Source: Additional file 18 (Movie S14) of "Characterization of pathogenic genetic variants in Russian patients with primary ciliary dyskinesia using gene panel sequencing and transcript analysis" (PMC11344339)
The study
The authors examine 21 Russian families diagnosed with primary ciliary dyskinesia, an inherited disorder of motile cilia, combining clinical examination, high-speed video microscopy of airway cells, a gene panel and transcript analysis.

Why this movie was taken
It is one of a series with one movie per proband. It shows live ciliated respiratory epithelial cells brushed from patient PCD-#14 II1, a 21-year-old man homozygous for the missense variant c.47T>G (p.Val16Gly) in ZMYND10, which encodes a factor for dynein arm preassembly and transport. Whether the brushing was nasal or bronchial is not stated for this patient. Cells in saline under a coverslip, phase contrast, 40X objective, no fluorescent marker or stain. The series was recorded at 124 frames per second, in top and lateral views, and analysed in slow motion. The first and last frames show different fields, so the file may join several clips. No clock or scale bar is visible in those frames; playback speed is not stated.

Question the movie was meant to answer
Do the cilia on this patient's cells move, on how many cells, and with what beat pattern and coordination?

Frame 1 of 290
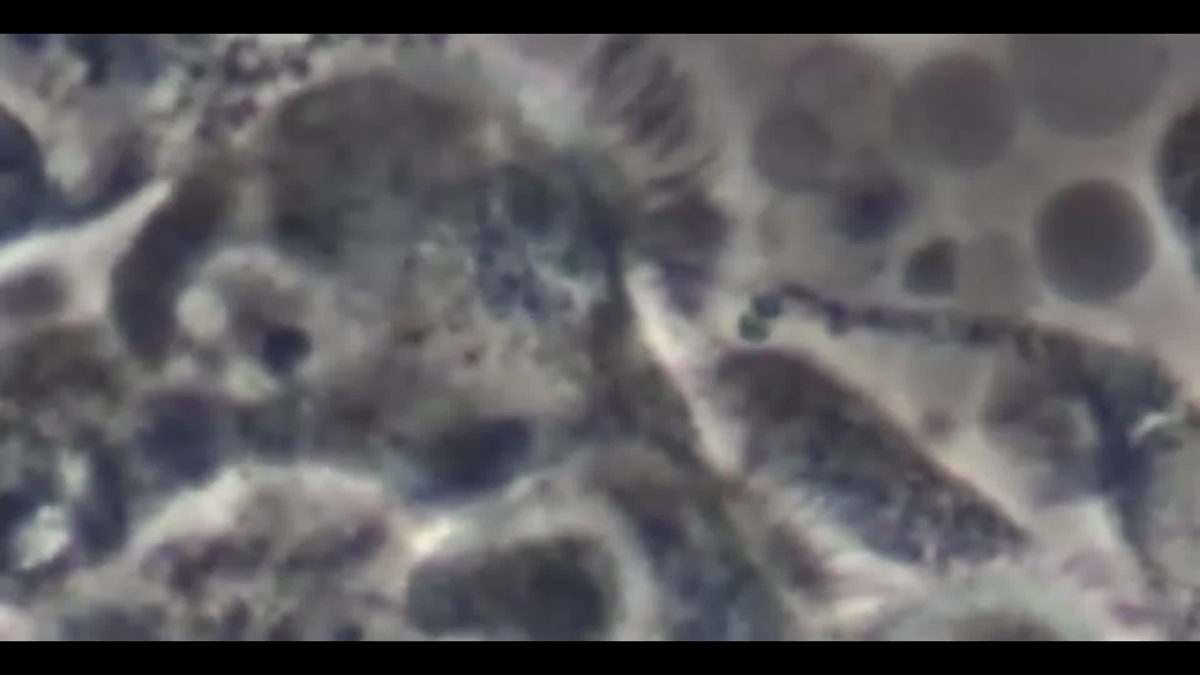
These are airway epithelial cells brushed from a man whose ZMYND10 carries p.Val16Gly on both alleles. In healthy airways, each multiciliated cell bears a couple of hundred apical cilia, whose 9+2 axonemes bend when outer and inner dynein arms slide neighbouring doublet microtubules past each other. Stroke and recovery, coordinated across cells, carry mucus toward the throat. ZMYND10 works before any of this, in the cytoplasm, where it helps chaperones fold and assemble the dynein arms. In other patients and in animal models its loss leaves cilia built but lacking arms, and usually immotile. The movie tests whether this missense change does the same.

Here the cells lie in a clump, with granular cytoplasm and pale vacuole-like spaces in places. At the clump's free edge, a ciliated border carries a tuft of long projections, seen side-on, so ciliogenesis has clearly proceeded. The shafts stand out as separate, roughly parallel strands or small bundles, which would suit stiff, still cilia, but one short exposure can also freeze a beating tuft, so motility remains open. The smooth round bodies in the fluid beyond are probably blebs or detached, swollen cells from brushing; drifting ones could reveal flow, though passive drift would have to be excluded.

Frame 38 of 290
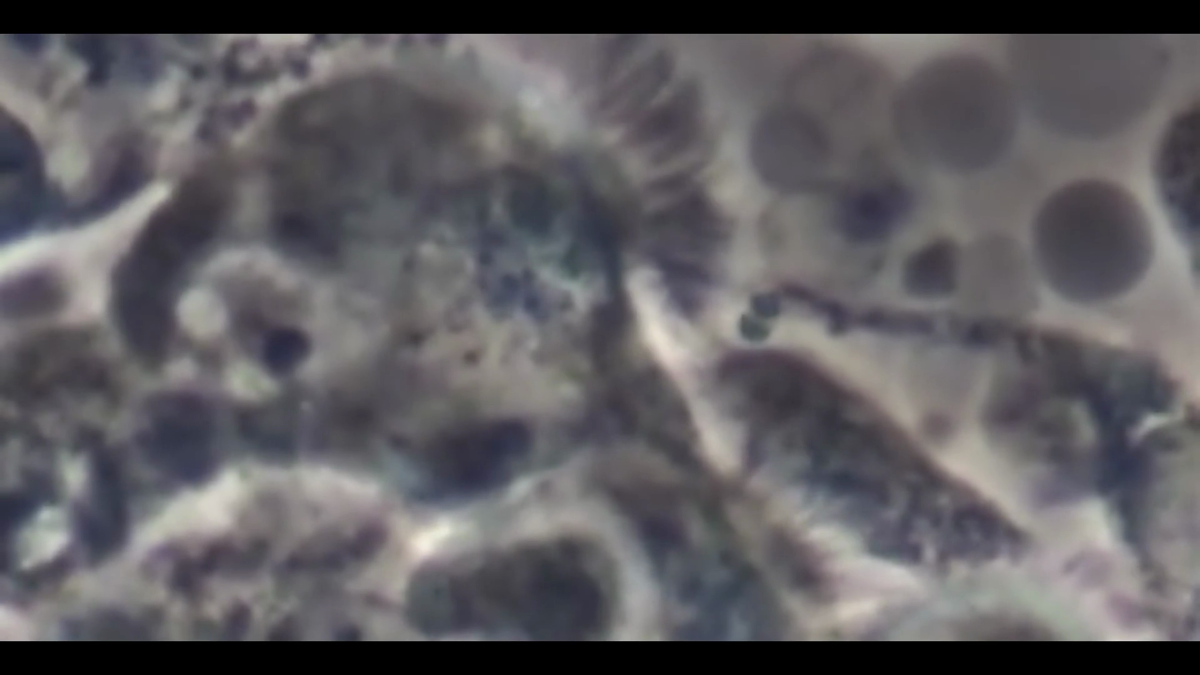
Cilia on this border are beating: the tuft passes through about one full cycle by the current frame. A notch first separates the upper shafts from the middle ones, then closes as upper shafts lean across it. The middle shafts gather into a dense, outward-pointing bundle near frame 30 and loosen, and the notch reopens. Apart from slow drift of the whole clump the cell body holds still, so the cilia themselves move. This weakens the earlier suggestion of stiff, still shafts and suggests that p.Val16Gly lets some dynein arms reach the axoneme, although the arms cannot be seen.

The cycle takes about 35 frames. Shafts lean and regroup around an outward posture, which fits reduced bending, and the lowest ones hardly move. Fine cilia beneath the elongated neighbouring cell sway too, as does a probable ciliated edge farther along, so motility is not confined to one cell. The paired bodies near the tips only rock slightly and the round bodies stay, so there is no evidence of useful transport, unless they are tethered.

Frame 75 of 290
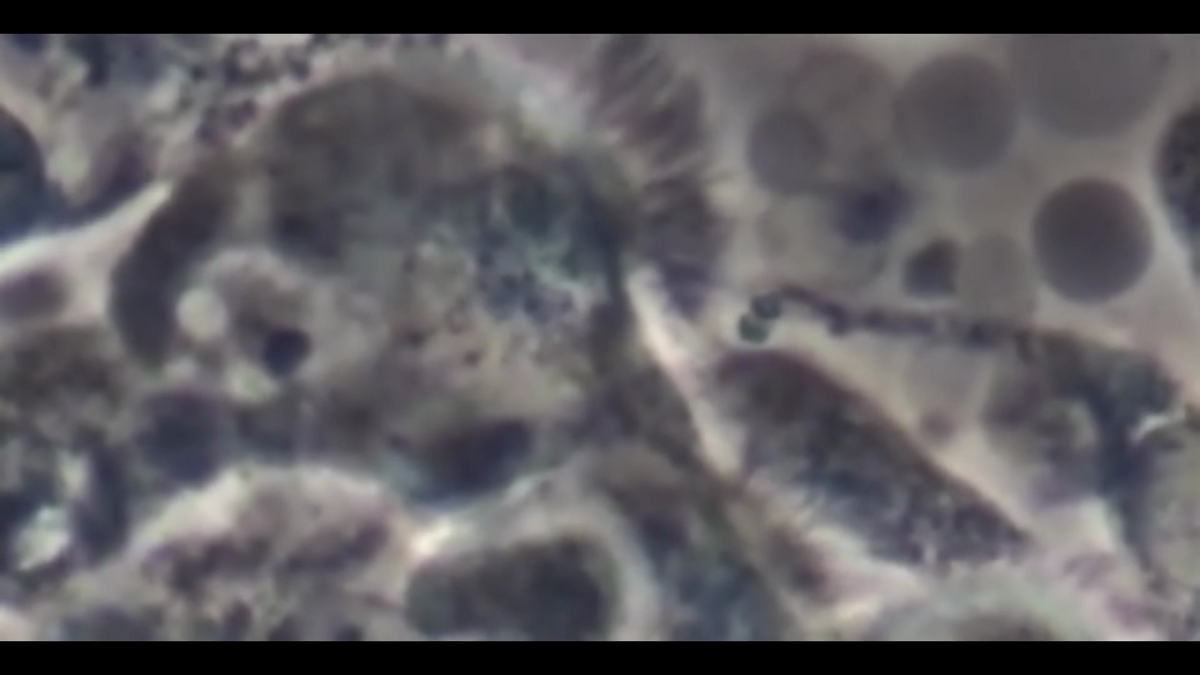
The cilia on this border keep beating through a second cycle, about as long as the first, and some shafts visibly curve along their length. Middle shafts bundle again near frame 63, when the upper group is loose, and the upper shafts then gather as the middle bundle opens. A repeating cycle on a cell that barely shifts suggests active sliding of doublet microtubules, so some dynein probably works in these axonemes despite p.Val16Gly, although a push from moving neighbours could bend a passive shaft. In mice, complete Zmynd10 loss stops ependymal cilia while a mild in-frame change leaves them beating [PMC6044906], so a partial defect is plausible.

The upper group lags the middle one by roughly a third of a cycle or more. Such a lag fits a travelling wave as well as poor coordination. Upper and middle shafts swing appreciably, while the lowest hardly change. The paired bodies near the tips rock slightly and the round bodies beyond remain, so the motion produces no visible net transport, tethering aside.

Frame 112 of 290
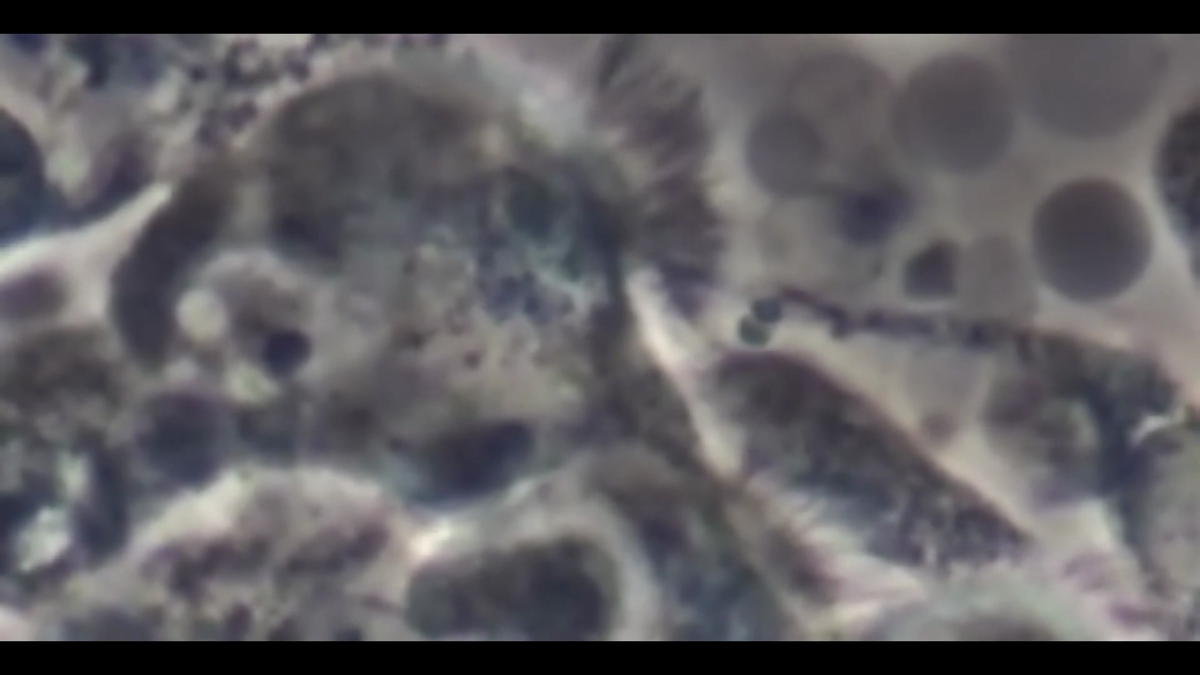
Cilia on this border continue to beat as local groups. The upper shafts gather first, then loosen as the middle shafts draw together into a dense bundle near frame 96, leaving a notch between the groups. That bundle opens into a looser fan by the current frame while the upper shafts begin to gather again. This is the third such cycle, and the upper-middle shafts now swing a little more widely than before. The lowest shafts still change least.

A repeated return to similar postures fits dynein-driven bending, probably from partly retained arms. Fluid coupling or entangled tips could also gather passive shafts around active ones. The groups again alternate rather than moving together, which is compatible with poor coordination but also with a phase difference in a normal wave. The paired bodies rock with a period close to that of the cilia, so moving shafts or oscillating fluid probably push them, but they and the round bodies show no net transport beyond the slow drift of the clump.

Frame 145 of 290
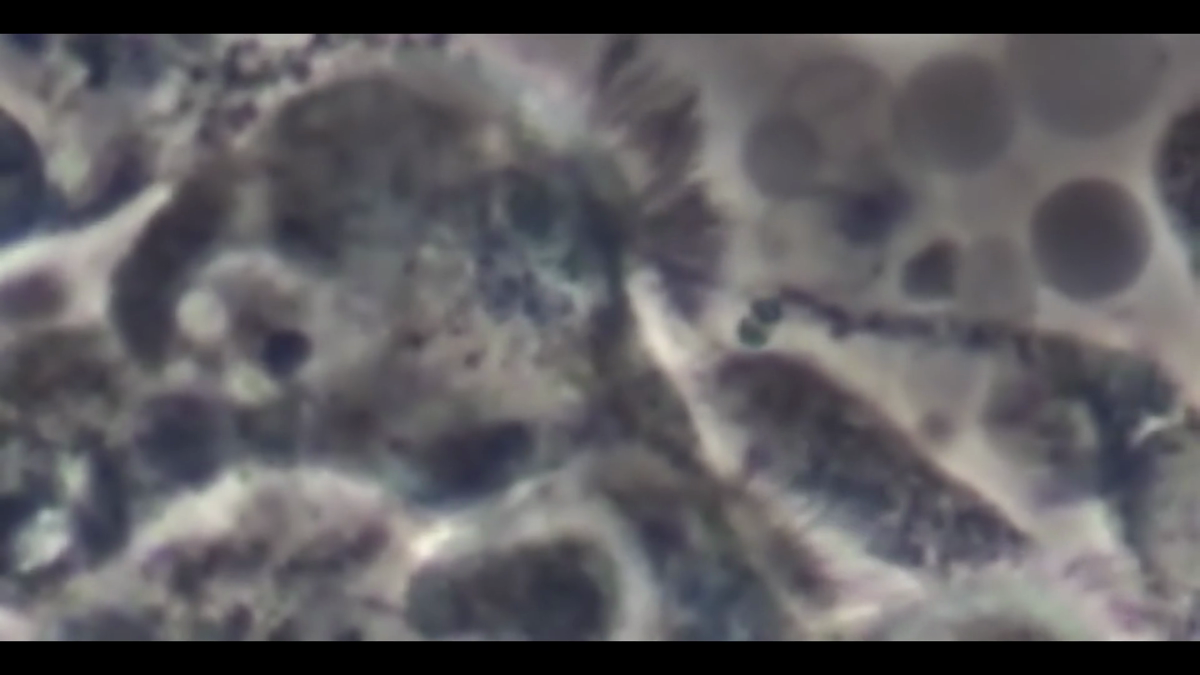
The cilia on this border complete a fourth gather-and-loosen cycle. Upper shafts gather early in the interval, middle shafts close into a compact, outward-pointing bundle near frame 128, and by the current frame a pale gap has reopened between the groups. Middle bundles recur about every 33 frames, whereas the upper shafts take slightly longer, so their lag seems to lengthen over the clip. This regularity strengthens the case for dynein-driven bending and retained motor function despite p.Val16Gly, and a changing lag would favour loose coupling over one locked wave, although only four cycles are available.

The split recurs at about the same place, perhaps where two patches, or two cells' cilia, beat at different rates. The lowest shafts again change little. Fine projections under the elongated neighbouring cell are cilia that sway back and forth in a cycle of similar length, and the probable ciliated edge farther along moves somewhat faster, at about 28 frames. Several cells therefore carry moving cilia. The paired bodies rock and the round bodies stay, with no net transport.

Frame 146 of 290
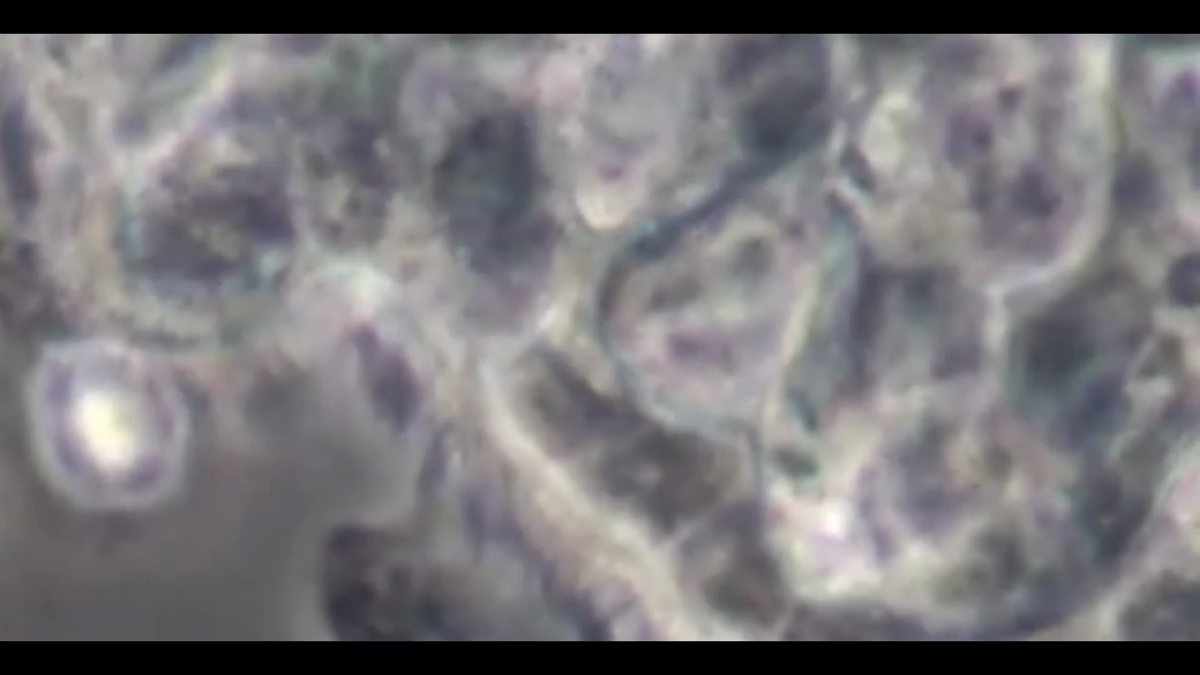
The change here comes from a cut to another group of this patient's cells, not from anything the cells did, so the borders followed so far end here. They showed slow, repeated beating without visible transport on more than one cell edge. A second field matters because motility in PCD can vary from cell to cell, and a missense protein such as p.Val16Gly might leave different cells with different amounts of assembled dynein.

In this group, epithelial cells pack tightly, with granular contents and sharp boundaries between many of them, and their clump faces open fluid along one edge. That edge is ciliated: in the cleft beside a granular body, slender shafts project into the fluid between two denser tufts. The refractile round body beside the edge is probably a rounded-up, detached cell, though its type is uncertain. A single moment says nothing about motion; shafts changing posture while the packed cells hold still would show whether beating extends to these cells.

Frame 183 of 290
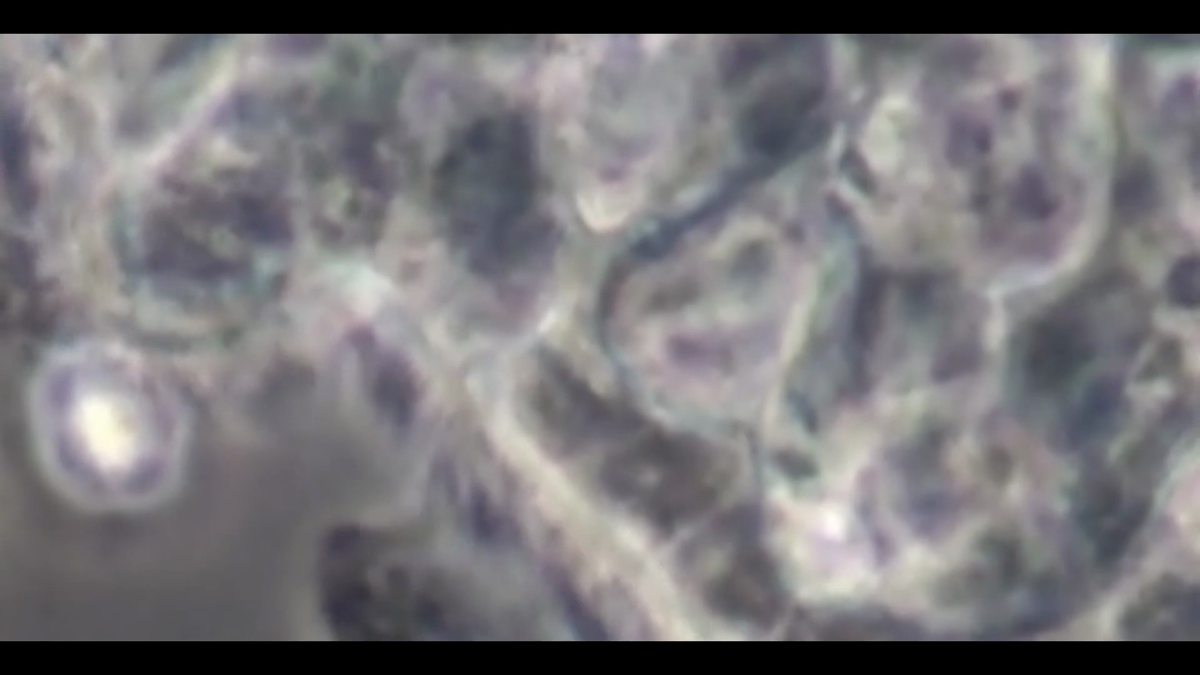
Cilia on this second group of cells are beating, so motility in this patient is not confined to one clump. Shafts in the gap between two denser tufts swing out beside the upper tuft and back toward the lower one three times, taking about 12 frames per cycle against about 35 in the first field. The sweep covers roughly a quarter turn, and shafts near the outward end curve. The packed cells behind stay still, so dynein-driven bending is the likeliest cause, again arguing that p.Val16Gly leaves motor function. If both fields play at the same speed, these cilia beat nearly three times faster, but that is not stated.

Other cilia keep different time. A strand at the top of the upper tuft peels away toward the adjoining wall late in the interval, and shafts farther down the lower border cycle more slowly than those in the gap. The granular body beside the gap rocks back and forth, so cilia or moving fluid probably push it. The round body stays beside the edge, giving no sign of transport, though it may be attached.

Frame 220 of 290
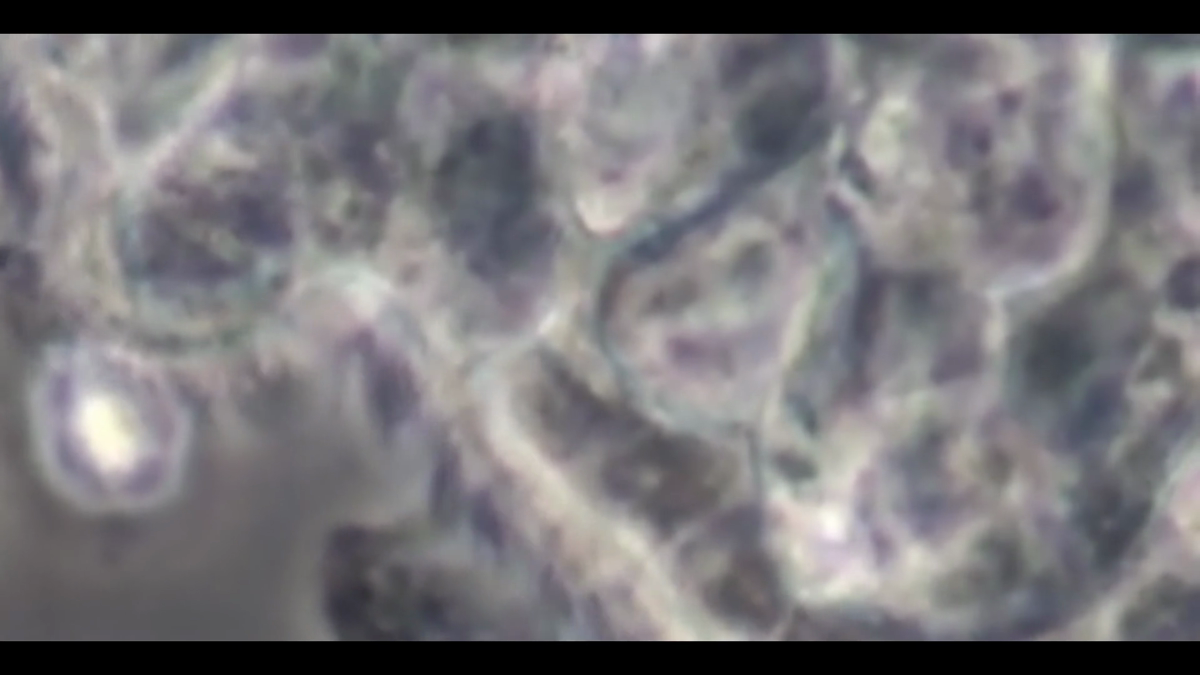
Cilia in the gap on this second group of cells keep a regular back-and-forth rhythm, with three more swings about 12 frames apart. Outward swing and return each take about half the cycle, so no fast effective stroke stands out from a slower recovery in this view, although a stroke tilted to the image plane could hide it. Some shafts curve along their length while the packed cells stay still. Such repeatable, large swings strengthen the case for dynein-driven bending, so p.Val16Gly probably leaves enough assembled motor for sustained cycles.

The lower tuft thins when shafts swing out and fills again on their return. At the top of the upper tuft, the strand that had peeled away rejoins it near frame 196, after a sweep lasting about 20 frames, so neighbouring cilia on the same cleft move much more slowly. Different speeds side by side argue against one coordinated wave along this edge. The granular body goes on rocking out of step with the gap cilia, and the refractile round body still shows no net transport, though it may be tethered.

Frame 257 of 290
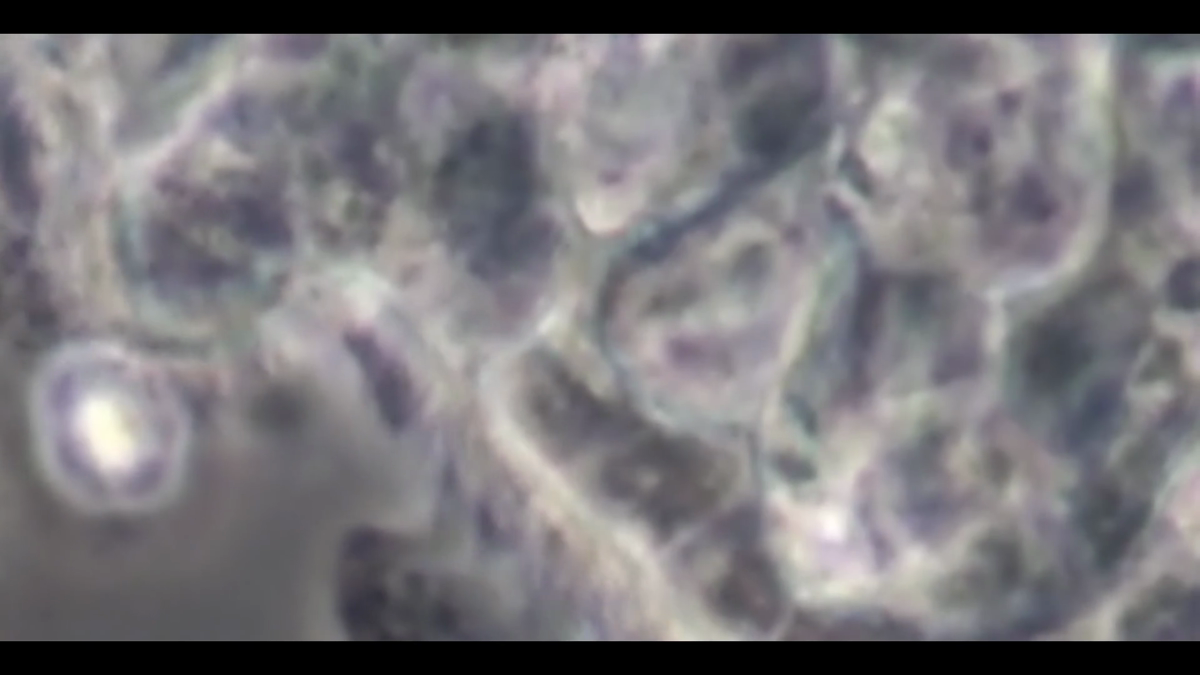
Cilia in the gap keep beating through this interval, so dynein-driven bending is sustained rather than a brief burst. The shafts swing outward beside the upper tuft and return toward the lower one three more times, still about 12 frames per cycle. Their grouping varies: a bundle leads some swings, while separate, curved shafts trail behind. Uneven dynein loading between axonemes could cause this, but so could overlap of shafts at different depths.

The granular body clearly rocks, moving away from the clump near frames 222, 236 and 251 and back between them. Its cycle is a little longer than that of the gap cilia, so these shafts do not drive it stroke by stroke; other cilia, perhaps its own, are likelier. The slow cilia near the upper tuft sweep out once more early in the interval, and a blurred dark body beside them pales as they pass and then darkens, so it may be covered or shifted by them rather than drifting freely. The refractile body stays, leaving net transport undemonstrated.

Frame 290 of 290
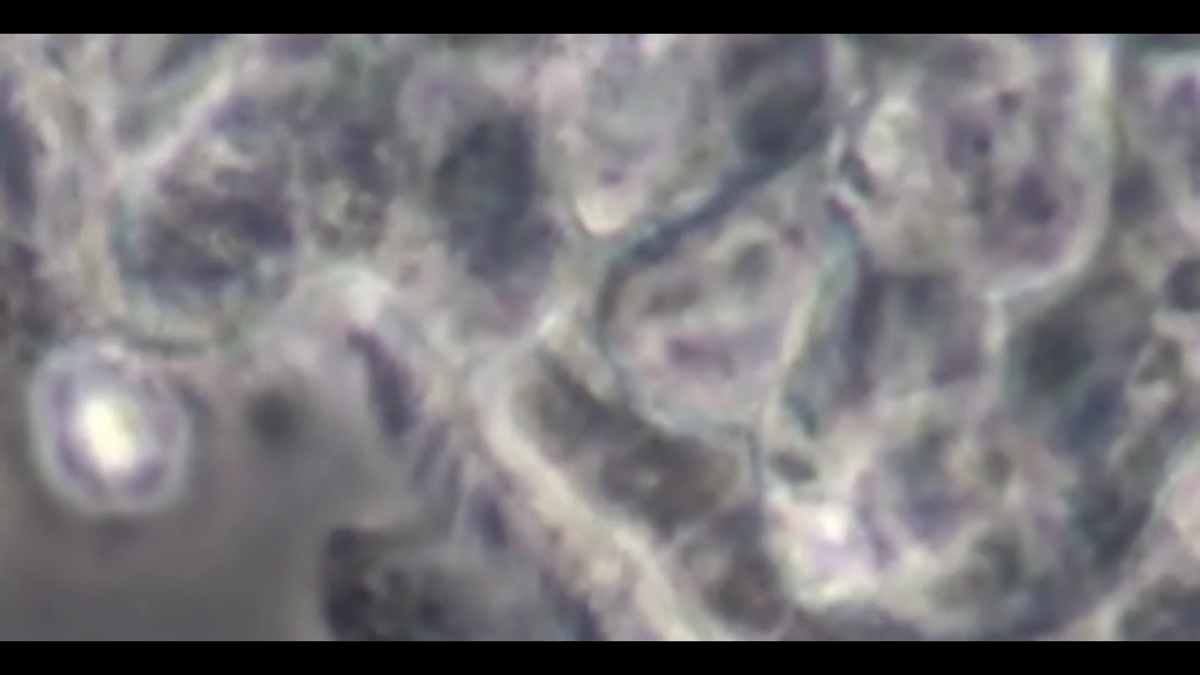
Cilia in the gap keep beating to the end of this clip, with three more swings beside the upper tuft at an unchanged pace of about 12 frames per cycle. The last moment catches them on the way back, with several separate, roughly parallel shafts leaning into the fluid while the lower tuft is dense, so neighbouring shafts share a similar tilt locally. Cilia at the top of the upper tuft make another slow sweep, so the mismatch in speed along this cleft persists.

The granular body rocks again while the refractile body stays put. It lies close to the clump from about frame 272 to 282, through both an outward swing and a return of the gap cilia, and then moves outward by frame 288. This supports a drive other than these shafts.

Across both fields, p.Val16Gly has probably left enough assembled dynein for active, rhythmic bending on several cell edges. A normal stroke shape, tissue-wide coordination and useful transport are not shown, nor is the fraction of motile cells.

